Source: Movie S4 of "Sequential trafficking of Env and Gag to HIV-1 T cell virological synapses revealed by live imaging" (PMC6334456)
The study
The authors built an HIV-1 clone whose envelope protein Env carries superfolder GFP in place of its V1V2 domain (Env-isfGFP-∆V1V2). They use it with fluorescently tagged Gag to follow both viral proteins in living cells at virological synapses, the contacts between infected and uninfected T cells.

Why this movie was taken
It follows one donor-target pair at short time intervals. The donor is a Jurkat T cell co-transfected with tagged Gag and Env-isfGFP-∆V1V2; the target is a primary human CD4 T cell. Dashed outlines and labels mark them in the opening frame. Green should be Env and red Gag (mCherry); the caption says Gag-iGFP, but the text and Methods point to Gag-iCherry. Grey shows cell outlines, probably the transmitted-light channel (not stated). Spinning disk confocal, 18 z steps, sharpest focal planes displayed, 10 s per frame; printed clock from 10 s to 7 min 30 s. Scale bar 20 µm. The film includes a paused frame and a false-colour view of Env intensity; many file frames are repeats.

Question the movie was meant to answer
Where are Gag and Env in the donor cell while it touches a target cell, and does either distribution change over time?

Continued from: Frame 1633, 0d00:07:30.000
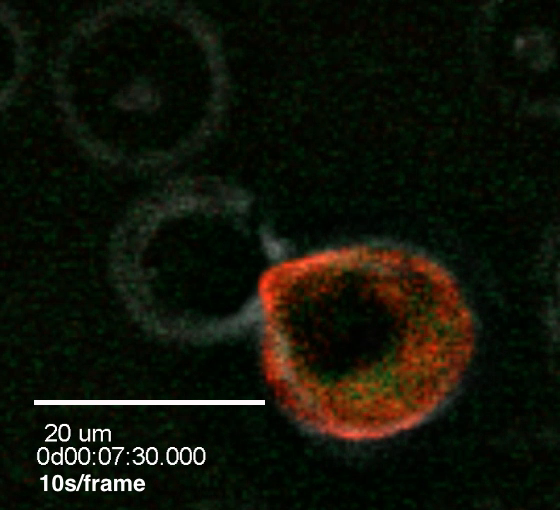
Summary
A Jurkat donor making Gag and Env stays bound to an uninfected CD4 T cell throughout. From other work, Gag reaches the plasma membrane from the cytosol, whereas Env travels through the ER and Golgi and is quickly endocytosed; surface Env can bind CD4 on the target. At 0:10 Gag fills the donor cytoplasm and lines its edge fairly evenly. Env is densest in a nuclear indentation away from the target, probably Golgi or recycling endosomes.

The pair rocks and pivots, with its largest joint turn, about 30°, at 3:30–4:10; by the end the target lies about 70° around from its starting direction. Env stays beyond the nucleus. From about 5:10 the donor edge is drawn into a corner at the contact. From 5:20 to the end Gag there peaks at about 1.4–1.6 times the average rim, and the Gag-only view at 7:20 confirms it. No viral signal is evident in the target.

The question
The movie answers this partly. Gag is cytoplasmic and peripheral, without a contact plaque at first (0:10–5:10), then enriched over a stretch of the contact edge for the last two minutes (5:20–7:30). Env is mainly internal, in a pool on the far side of the nucleus. The pool shows no sustained shift toward the target (single-channel views at 0:10 and 7:20). The first view marks faint contact-facing Env, not resolved from ER or vesicles beneath the membrane; the last shows no bright patches there.

The two proteins are thus distributed differently, and only Gag shows a likely change. Folding, or the change of view inside the donor at 5:10–5:30, could mimic Gag recruitment; dim signal, bleaching and changing focal planes could hide surface Env. One pair of unknown contact age cannot establish a general pattern.

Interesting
1. The Gag-rich stretch coincides with donor deformation (5:10–7:30). Traction may promote Gag assembly, or simply fold membrane. I am fairly confident in the lasting local brightness, but not in the cause; another film of this study shows Gag-rich, Env-poor protrusions at a leading edge. A neutral membrane dye, Gag:dye ratios and actin inhibition in the target would help separate them.

2. Target and donor interior usually turn in the same sense (to 2:40, and 3:30–4:10), but not always equally: the interior turns farther around 2:00, and the target steps about 10° on its own at 2:50. The bond may hold firmly yet allow a little sliding. Joint turning is clear, sliding less so because the steps are small and focus changes, especially at 5:10–5:30. A neighbouring cell also touches the target repeatedly and may push it. Surface landmarks tracked in full 3D, with or without CD4 blockade, would test this.

3. The donor nucleus stays between Env pool and contact. Its secretory centre probably does not polarise here. At immune synapses the centrosome typically turns within about 5 min (PMC3459186). It lay near the contact in about 60% of fixed HIV-1 synapses between primary T cells, against 24% of contacts without one (PMC3164651), so this pair may be an early or incomplete synapse. I am fairly sure of pool position, unsure of its identity. Live centrosome and Golgi markers, filmed from first contact for an hour, would test this.

